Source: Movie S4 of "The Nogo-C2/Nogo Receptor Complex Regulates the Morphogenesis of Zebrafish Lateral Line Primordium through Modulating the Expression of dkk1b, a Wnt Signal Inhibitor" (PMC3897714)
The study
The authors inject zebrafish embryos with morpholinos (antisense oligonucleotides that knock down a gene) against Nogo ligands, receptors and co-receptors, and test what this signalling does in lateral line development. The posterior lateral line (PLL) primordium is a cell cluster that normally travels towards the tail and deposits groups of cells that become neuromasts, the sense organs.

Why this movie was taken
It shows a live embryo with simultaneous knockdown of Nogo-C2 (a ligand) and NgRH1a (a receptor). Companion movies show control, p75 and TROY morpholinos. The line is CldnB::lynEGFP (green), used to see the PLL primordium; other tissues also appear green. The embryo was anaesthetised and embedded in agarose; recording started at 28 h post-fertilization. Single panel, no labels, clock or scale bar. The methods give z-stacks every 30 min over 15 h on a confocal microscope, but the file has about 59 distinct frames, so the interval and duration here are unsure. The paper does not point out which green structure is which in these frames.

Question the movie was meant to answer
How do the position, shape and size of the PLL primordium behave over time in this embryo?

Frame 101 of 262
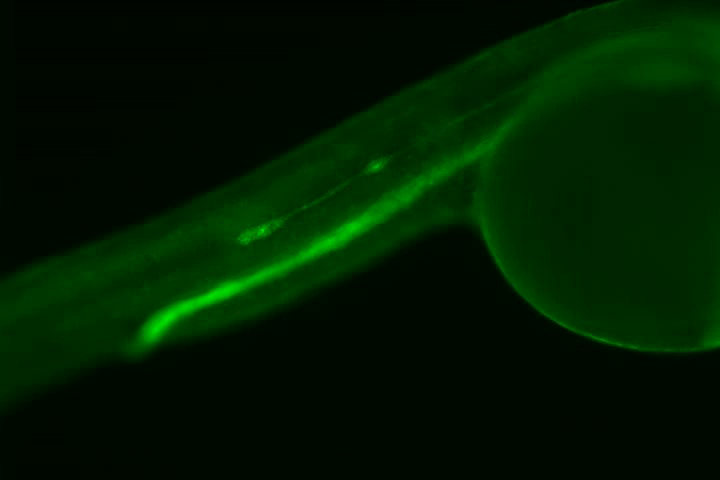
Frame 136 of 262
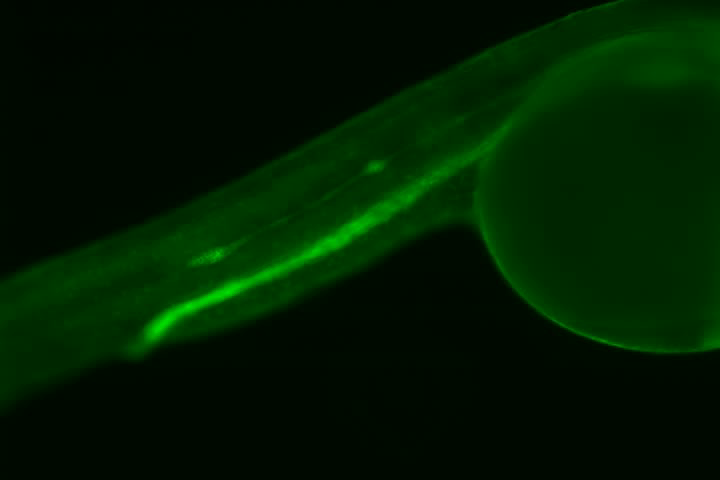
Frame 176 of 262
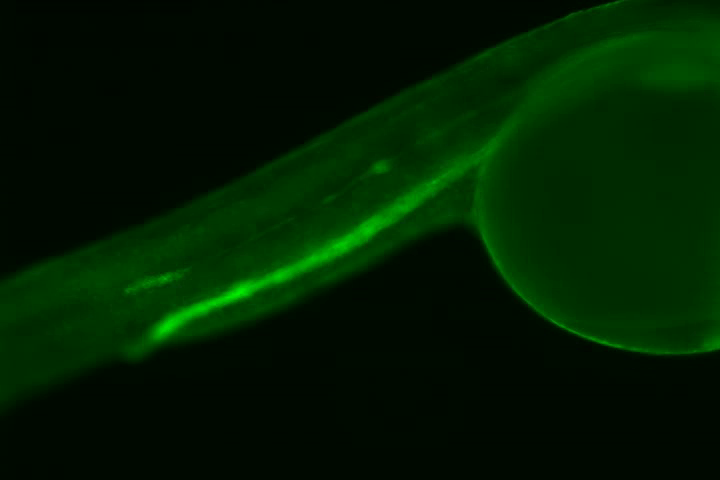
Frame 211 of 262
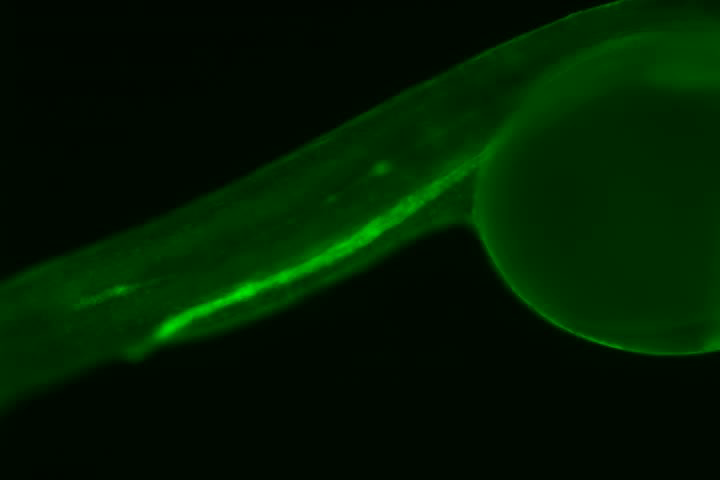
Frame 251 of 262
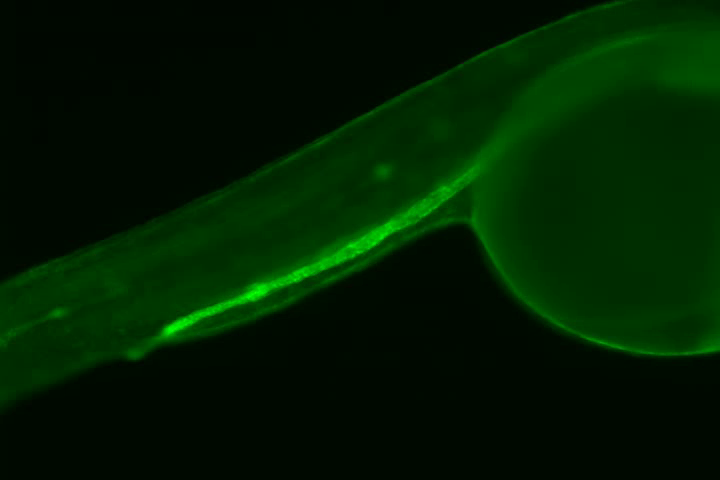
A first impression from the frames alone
A slender primordium keeps migrating far beyond its first proneuromast without an established second deposit. Seen: the leading group is short and narrow after separation. It advances almost throughout and carries a second knot that still shifts at the last recorded step. Established: migration can continue at reduced cell number, while rosette supply limits deposition. Inference: the double knockdown may reduce cell number or rosette renewal more than it affects guidance. The notes put the knot about one yolk-extension length past the first deposit, against about three quarters in the control. With one embryo each, and the front leaving the field, a wider gap is only suggested.

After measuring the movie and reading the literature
Small lateral line cluster drops second organ late
In one fish embryo lacking two Nogo signalling parts, the travelling cell cluster that plants sense organs keeps moving and is only just releasing its second organ bud when the recording stops, which fits the smaller cluster and missing sense organs that the authors already reported.

Two things must come first. The tests that would settle cause (nuclei, rosettes, division, many embryos) cannot be run on this movie. And one test went against the reading: with a brightness-adjusted threshold the leading group is 0.3-0.4 of the control's area scaled by yolk-extension length, but 0.7-0.9 scaled by trunk depth, where its width is no smaller at half maximum. 'Slender' is therefore not firmly shown here.

The lateral line primordium is a travelling cell cluster that leaves sense-organ precursors behind. In this double knockdown of Nogo-C2 and NgRH1a (one embryo), it does keep travelling. The file holds 21 time points, not 59. Along the straightened path the first knot slows and stands still while the leading group advances at about 21.5 px per step, with a slow patch when it rounds up.

The first reader's 'no established second deposit' is literally true, because the second knot still shifts at the last step. But its steps shrink from 21 to 16 to 10 px and its neck thins, as the control's second knot did before stopping. The second deposit is late and in progress, not missing. By the end the gap is 356 px against 234 in the control: 1.3x by yolk extension, about 2x by trunk depth, 2.0-2.7x in the group's own lengths. In 2 of 2 companion morphants the gap is also wider than in the one control, clearly in TROY, weakly in p75.

The best reading is that guidance is spared while cells or rosettes are in short supply. The mechanism is inferred, not seen. The paper supports it in other embryos: a nearly two-fold smaller primordium, one or no rosette instead of two to three, chemokine receptor and lef1 patterns kept, pea3, dkk1b and atoh1a reduced, and fewer neuromasts. Its division index is not significantly changed, so the reader's 'reduced renewal' is supported for rosettes but not for division. The marker embryos were chosen for malformed primordia, which limits this support. Ordinary variation, scale differences, an unseen earlier deposit and morpholino side effects remain open.

The phenotype is in the source paper. Elsewhere the nearest match is the insm1a morphant, with L1 often normal and L2 too far back; yap1 mutants, small but with normal neuromast number, warn against a simple size rule. What is left is one gap measurement in one embryo, so interest is low.

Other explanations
1. Embryo-to-embryo variation or view and scale differences explain the gap and size: about 25%. For: n = 1 per condition, gap excess 1.3x to 2.7x and size 0.3 to 0.9 depending on ruler, p75 close to control. Against: every ruler gives a wider gap here, and TROY agrees. Decisive test (many embryos) cannot be run.

2. The second deposit fails rather than being late: under 10%. For: still moving 10 px at the last step; no stop seen. Against: deceleration and thinning neck match the first deposit and the control.

3. The knot called first is not L1, with an earlier deposit over the yolk out of focus: about 10%. For: a thread runs anteriorly from frame 1; the first knot is more caudal along the extension than in the control. Against: no earlier knot seen, though focus there is poor.

4. General morpholino toxicity or delay: 10-15%. For: no mutant; dkk1b rescue shown only for p75 and TROY. Against: splice-blocking and reporter controls for each morpholino, low TUNEL.

5. Bleaching or focus loss: under 10%, adds to thinness after step 17. Against: peak brightness at the measured steps is similar to control (86 against 78).
These overlap and need not sum to one.

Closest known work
Nearest: PMC3897714 (source, opened): same embryos, same conclusion; the gap is not measured.
Nearest elsewhere: PMC5539400 (insm1a morphants, opened at passages): smaller primordium, fewer rosettes, in about 55% (66/121) L1 normal and L2 more posterior, later neuromasts often lost, almost all primordia at the tail tip by 72 hpf. Differs: other gene, and division is reduced.
PMC7841142 (ncam1b and fgfr1a morphants, opened at passages): smaller primordium, fewer neuromasts, first deposit after about 450 against 400 um with fgfr1a knockdown. Differs: migration clearly delayed or stalled.
PMC4596637 (Amotl2a/Yap1, opened at passages): says smaller primordia such as lef1 mutants deposit fewer, not smaller, neuromasts; but yap1 mutants have fewer cells and a normal neuromast number, against a simple size rule.
PMC4249873 (PrP2 morphants, opened at passages): remaining neuromasts displaced posteriorly.
The lef1 papers themselves (McGraw 2011, Valdivia 2011, Matsuda 2013) were seen only as citations.
Left as new: only a gap value in one embryo per condition.

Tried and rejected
'59 distinct frames' as time points: rejected, 21.
'No second deposit' as a biological statement: rejected; the knot is decelerating when the file ends.
'Half the control area': withdrawn after the brightness-adjusted test gave 0.3-0.9 depending on threshold and ruler.
Speed against control: inconclusive; the two rulers disagree (0.059 against 0.074 extension lengths, 0.167 against 0.137 trunk depths per step).
Yolk extension as a common ruler: unreliable, p75's is about 200 px.
Fixed-threshold segmentation failed in the first four time points and after step 17; not used.
Cannot be run: nuclear counts, rosette counts, more embryos, later times with the front in view.

